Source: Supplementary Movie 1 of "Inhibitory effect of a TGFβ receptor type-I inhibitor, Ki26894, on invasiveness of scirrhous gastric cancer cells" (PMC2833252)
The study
The authors culture human gastric cancer cell lines, two from scirrhous (diffuse-type) and two from non-scirrhous carcinomas, with or without TGF-β1 and Ki26894, a small-molecule inhibitor of the TGF-β type I receptor kinase. They examine cell shape, migration, invasion and related signalling.

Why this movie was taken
It belongs to the migration part of the study. It shows living OCUM-12 cells, a scirrhous gastric cancer line, cultured with TGF-β1 (10 ng/ml is the dose used in the paper's assays; it is not restated for the movie). Supplementary Movie 2 is the control for comparison. This is a single panel of greyscale transmitted-light images, with no fluorescent marker; the cells are sparse and no wound edge is labelled. There are 81 frames. Frame interval, total duration and scale are not given, and no clock or scale bar is visible in the first and last frames.

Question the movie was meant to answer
How do OCUM-12 cells behave over time in the presence of TGF-β1, in their movement, shape and contacts with each other?

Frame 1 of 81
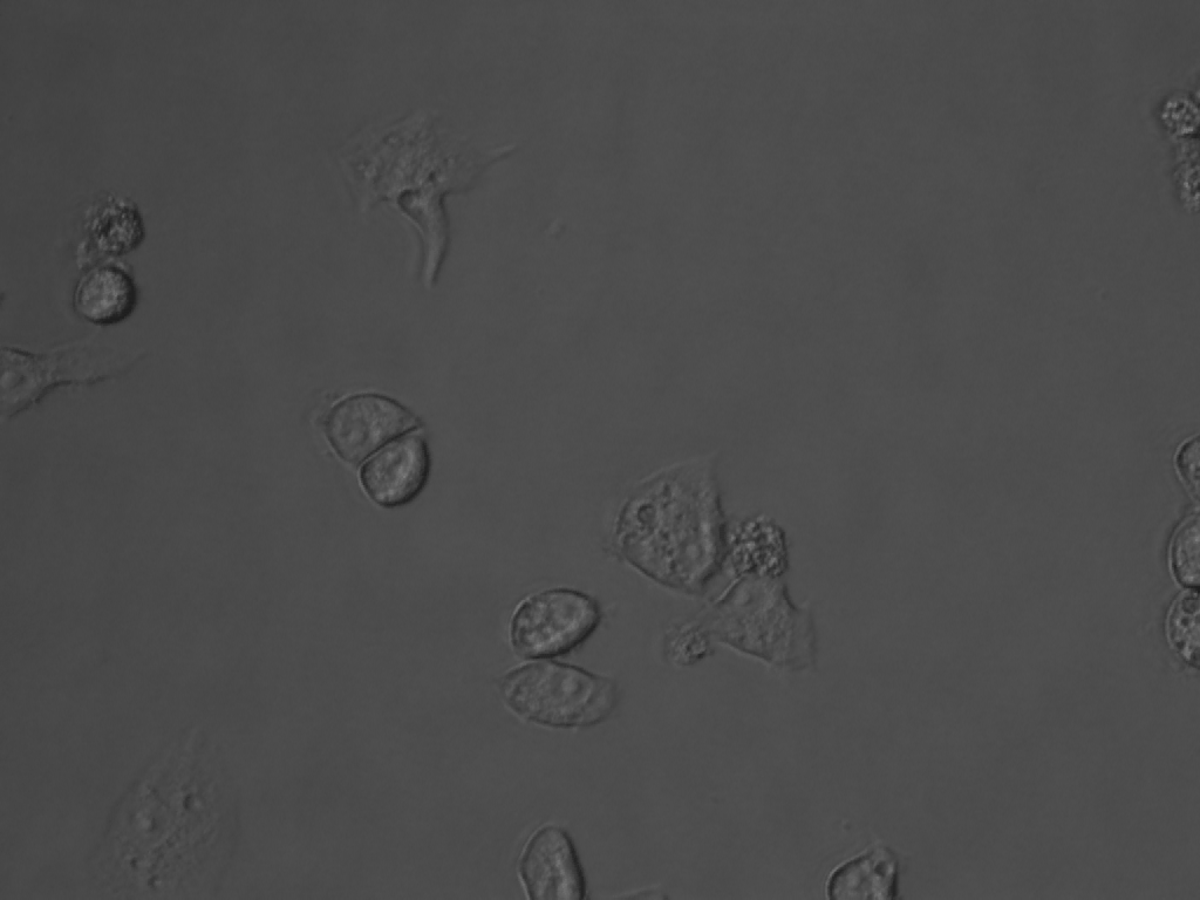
These OCUM-12 cells come from a scirrhous gastric carcinoma, a tumour type that infiltrates the stomach wall as scattered cells. In other carcinoma cells, TGF-β1 brings together its type II and type I receptors, and the type I kinase phosphorylates Smad2/3, which enter the nucleus and change transcription; Rho-family GTPases and MAP kinases can also respond. Over hours this often weakens E-cadherin junctions and remodels actin and integrin adhesions, so cells spread, polarise and crawl. The movie asks whether OCUM-12 cells do this with ligand present.

The population starts out mixed. Several cells are compact and smooth-edged, thick enough to refract strongly, and sit in pairs; one pair shares a straight, flat boundary, so the two cells are either adhering or are recent daughters. Others have flattened onto the substrate: a thin fan-shaped cell has drawn out a tapering process, probably a tail or protrusion, and two broad cells next to the central pair have thin lamella-like margins, with vacuoles in one. Rough, granular round bodies beside some cells are probably dying cells or debris. How long TGF-β1 has been acting is not stated, so these spread shapes cannot yet be credited to it, and a single frame cannot show motility.

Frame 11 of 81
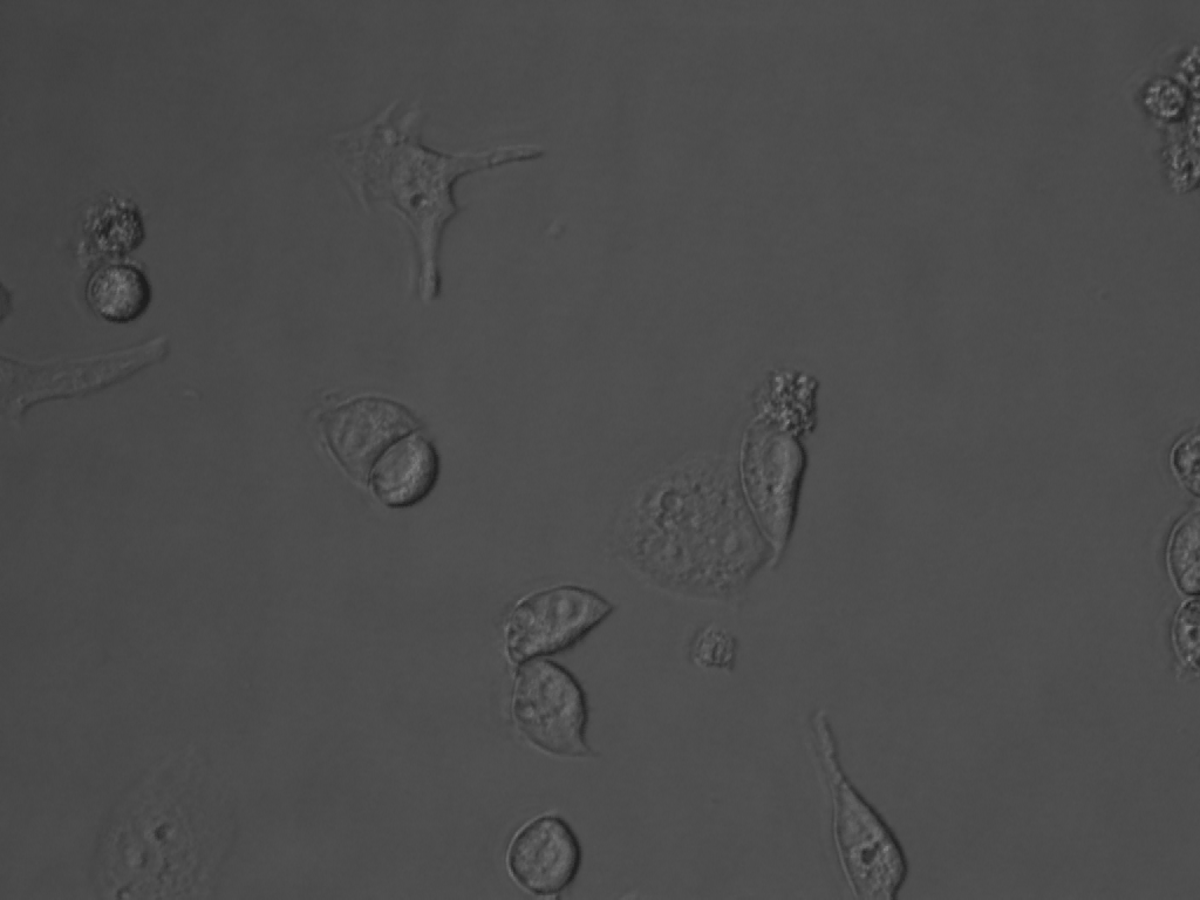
Motility is now visible, and it varies from cell to cell. The lower of the two broad central cells polarised: its spread sheet narrowed into a spindle, it slid along the flank of its vacuolated neighbour, and its tail thinned and shortened, leaving a small granular body behind. A larger granular body travelled at its leading end, probably stuck to its surface. This fits actin-driven protrusion at the front with myosin-powered rear retraction. The neighbour stayed near its place while its margin extended, drew in and flattened again.

Contacts are labile in some cells and stable in others. The compact pair beside them opened a clear gap and then touched again, so weak adhesion is likely, whereas the pair with the straight boundary stayed joined. The fan-shaped cell pulled its body into a multi-armed form with little net travel, probably because its arm tips remained anchored. Without the control, none of this can be assigned to TGF-β1.

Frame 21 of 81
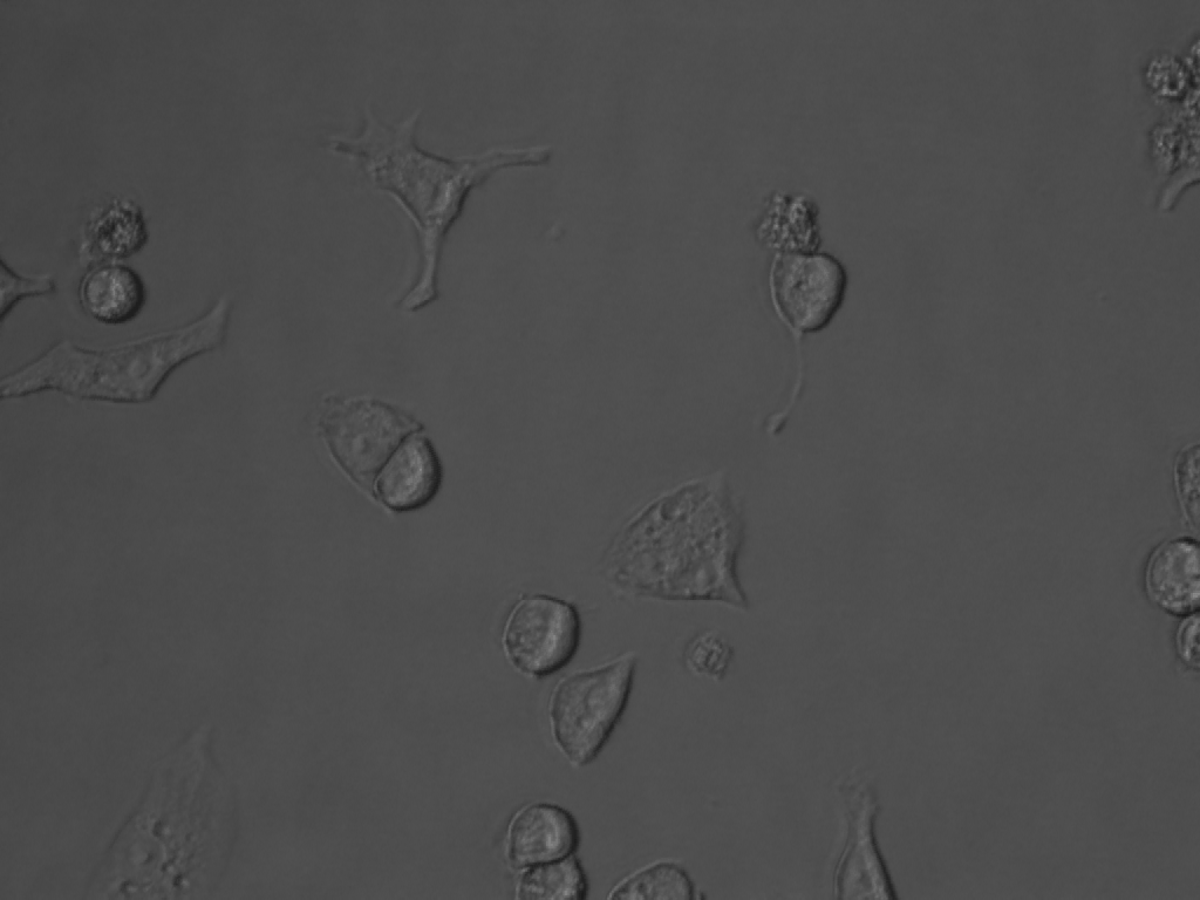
The spindle cell pulled away from its vacuolated neighbour, and the contact between them held under load before it broke. As the spindle's body advanced, its rear stayed joined to the neighbour's near corner and thinned into a long thread. The neighbour's corner was drawn out to meet it, so the two were probably adhering and transmitting tension, although the neighbour may also have protruded actively. The link then parted: the spindle kept a thin tail with a bulbous tip, the neighbour's corner recoiled, and the spindle's body rounded up, probably because its contractile cortex now met less anchorage. The granular body stayed attached throughout.

The compact pair separated, touched and separated again, which supports the weak adhesion suggested earlier, while the straight-boundary pair held. The multi-armed cell kept its arms with little net travel. Near the rounded cells, another cell spread and advanced into view. Detachment is thus stepwise here, but the movie alone cannot show that TGF-β1 drives it.

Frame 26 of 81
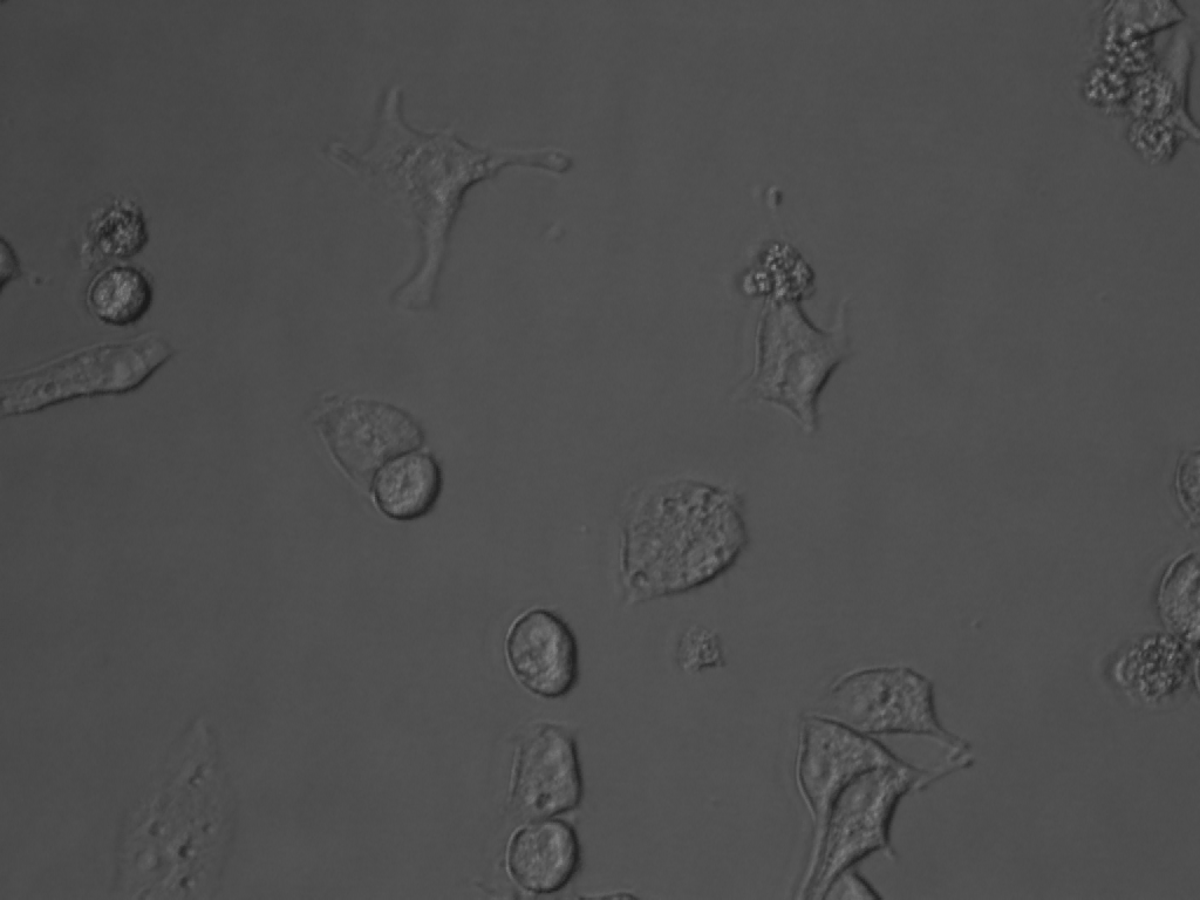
The rounding of the former spindle cell was transient. Over four frames its body lengthened as the tail shortened and thickened, as expected if new protrusion is re-stretching it. In the last frame it lies flattened and multi-cornered, displaced back toward its tail, so its migration lacks persistence. All the cells changed together at this last step and the illumination stepped too, so filming was probably interrupted and the turnaround need not have been fast. The granular body came back with it. The small speck on the far side of this body lies at the end of a faint strand, so it is probably the tip of a thinned, still-attached process, not lost cargo.

Contacts formed as well as broke. One member of the compact pair touched its partner again, left it and apparently joined the rounded cell below, so these cells exchange neighbours instead of simply scattering. Nearby, spread cells now touch through overlapping margins and thin processes. How they gathered falls in the same break; immigration is likelier than division, because spread cells had already been entering there and no mitotic rounding was seen. The straight-boundary pair still holds, though its smaller cell looks rounder.

The vacuolated and multi-armed cells remodelled with little travel. At the culture's far side, a compact cell first became dense and dark and then coarsely granular, a sequence that suggests cell death. TGF-β1 dependence remains untested here.

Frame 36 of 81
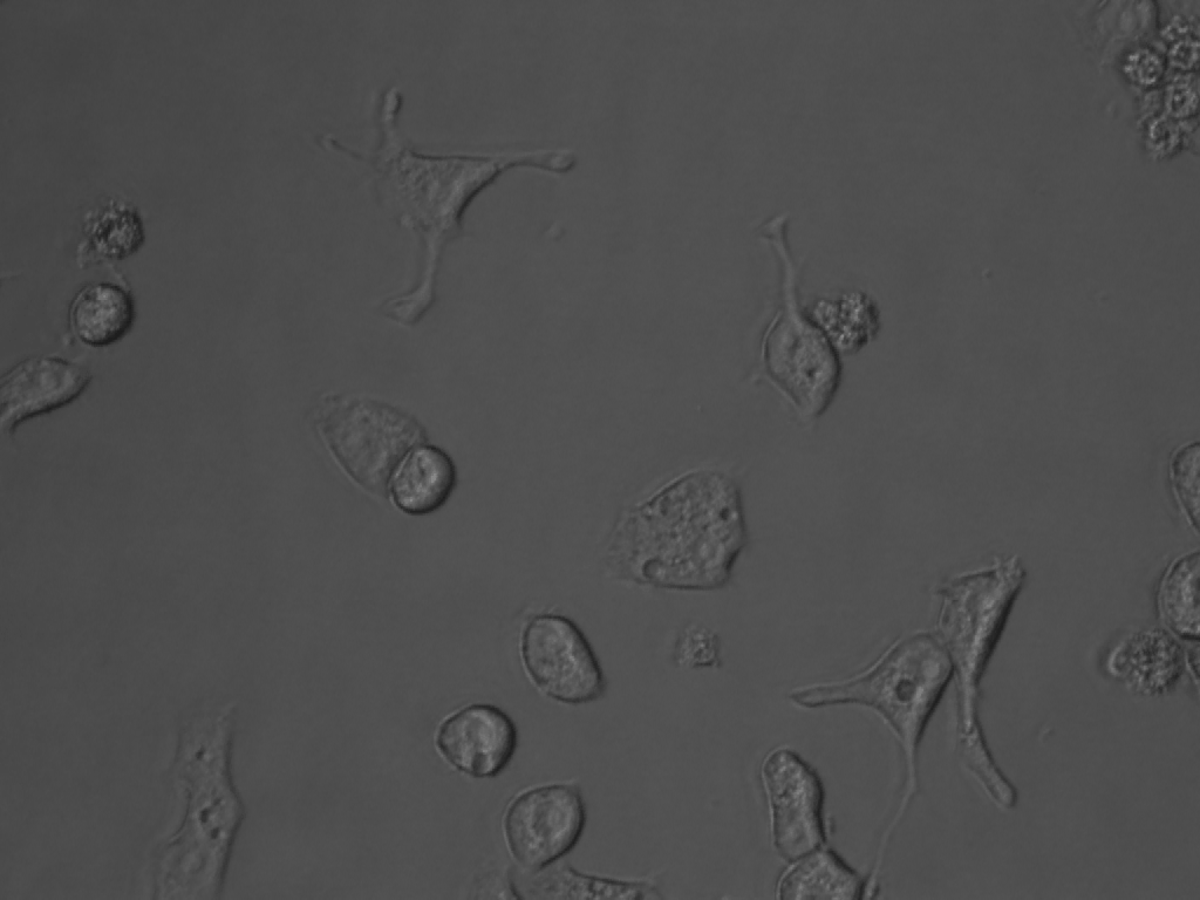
The group of spread cells near the vacuolated cell is dispersing, with its members sliding past one another before they part. One becomes a spindle and moves out ahead. A second follows, still touching it, while a long thread links its rear to the cells behind. An arched process between this follower and a rear cell disappeared as a free arm formed on the same side, probably because the contact released under tension. This repeats the stepwise detachment seen earlier, so weak but load-bearing adhesion is not unique to one pair.

The mobile member of the compact pair left the rounded cell, touched its old partner again, elongated past it, then reversed and rounded up alone. Its neighbour exchange was therefore brief, and again its direction did not persist.

The former spindle cell extended a long arm with a flared, probably adhesive tip, while the granular body moved to its flank. The vacuolated cell shifted its lamella from side to side, and the straight-boundary pair stayed joined, so motility and adhesion remain heterogeneous despite shared TGF-β1.

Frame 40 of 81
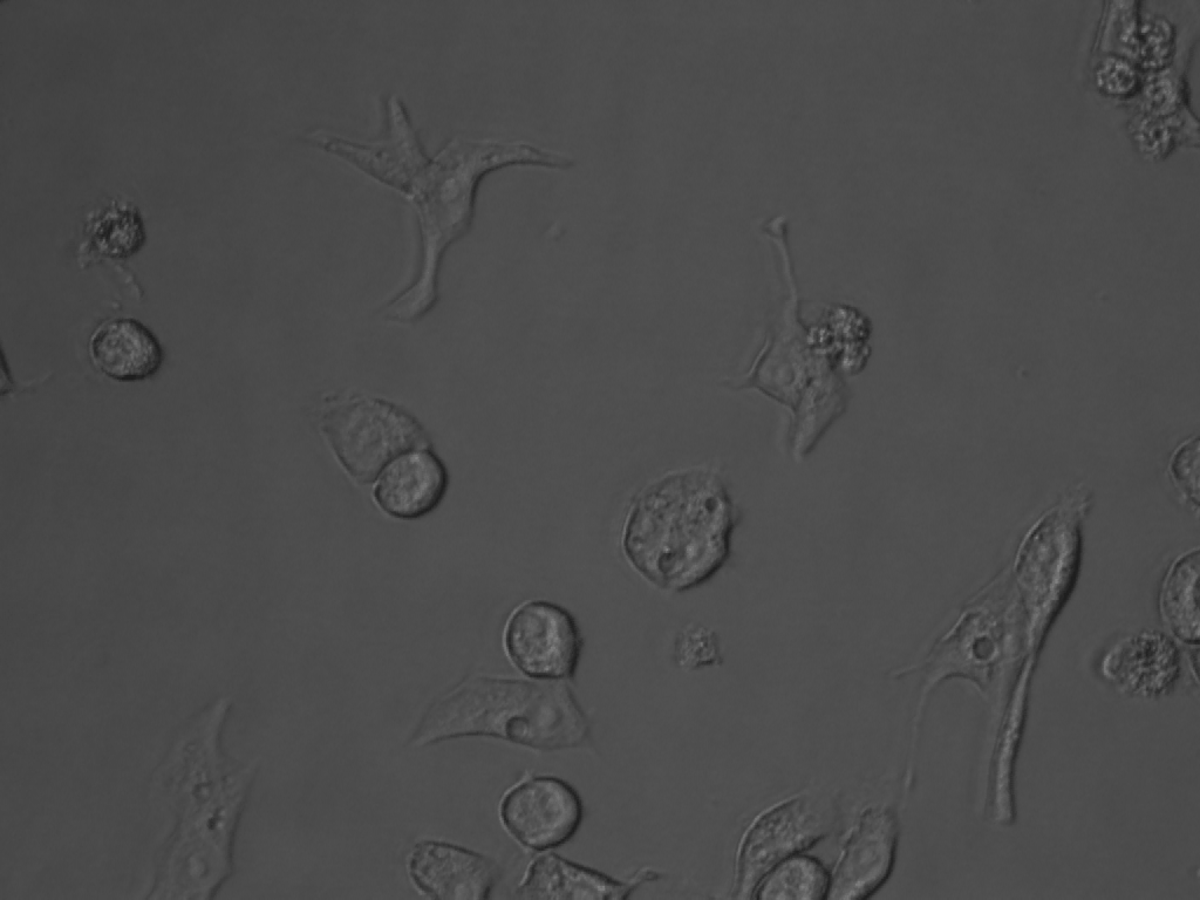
The leading spindle cell is extending faster than it retracts: its body advanced while its tail end stayed almost in place, so the tail lengthened, probably because rear adhesions release slowly. The follower withdrew its free arm early, then flattened and spread along the leader's flank, its thin margin reaching the tail. Contact persisted despite its trailing thread, so this pair is moving together for now, and the dispersal noted earlier is incomplete.

The rounded mobile cell returned to its old partner, touched it, then flattened into a broad, pointed sheet beneath it while the partner stayed compact. Rounding here was reversible, and contact does not prevent spreading.

The vacuolated cell did the opposite, drawing in its lamella and rounding, probably through cortical contraction; mitotic entry cannot be excluded. The former spindle cell sent out a protrusion opposite its still-anchored arm, which favours stretching over directed travel. The straight-boundary pair held.

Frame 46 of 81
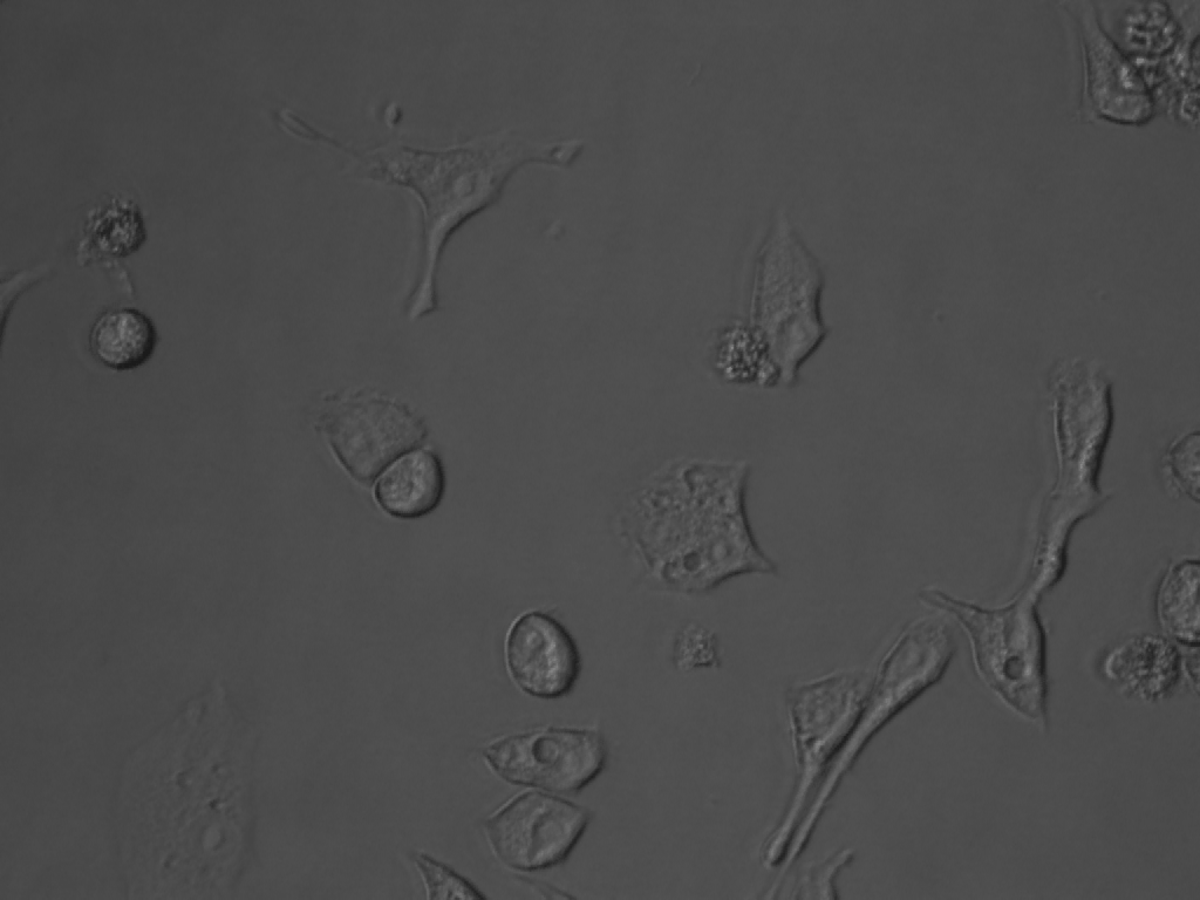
The leader's slow rear has now let go. Its long tail shortened and thickened as it slid past the follower, whose thread to the cells behind also parted. The two now touch only end to end, so their shared travel is becoming separation. Behind them, two more cells elongated side by side and advanced with long parallel tails, a stretch-then-retract cycle probably limited by how fast rear adhesions release.

The vacuolated cell alternately spread and rounded without dividing, so the mitotic entry I allowed earlier now looks unlikely; cycles of protrusion and cortical contraction fit better. The multi-armed cell withdrew one arm but left its tip as an isolated fragment, supporting anchored arm tips. The former spindle cell retracted its flared arm and spread again, its granular cargo switching flanks.

The mobile cell left its compact partner and met the rounded cell below, which flattened beside it. The straight-boundary pair still holds.

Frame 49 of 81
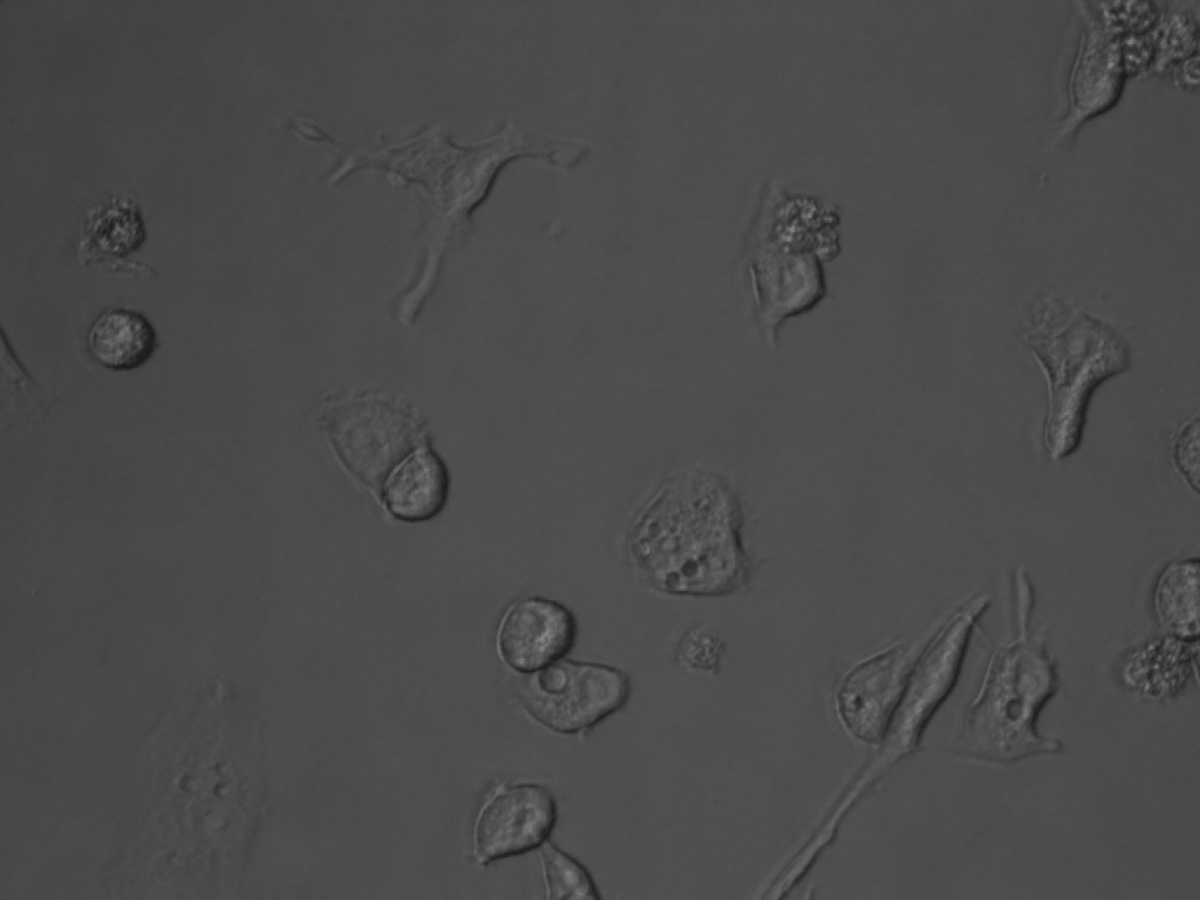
The leader and follower have now separated, apparently by pulling in opposite directions. The leader widened its front into a ruffled fan as the follower spread a new lamella on its far side, and their end-to-end link thinned into a thread over two frames. It broke before the third: the leader's tail shortened abruptly into a stout rear, while the follower kept a narrow stub. Slow stretching followed by fast recoil suggests a tensed adhesion that failed, with myosin contraction then shortening the freed tail.

The follower was not fully free, because its side arm met the front cell of the trailing pair and a fine strand still joins them. In that pair, one cell pulled in its tail and rounded; the other remains tethered by a long one.

The multi-armed cell took back the arm tip that had looked isolated within a frame or two, so that tip had probably stayed joined by a strand too fine to resolve.

The mobile cell left its lower neighbour and rejoined its old partner, and the lower cell touched a newcomer, so contacts keep being exchanged. The granular body crossed its carrier as that cell contracted. The vacuolated cell rounded and respread again, and the straight-boundary pair held.

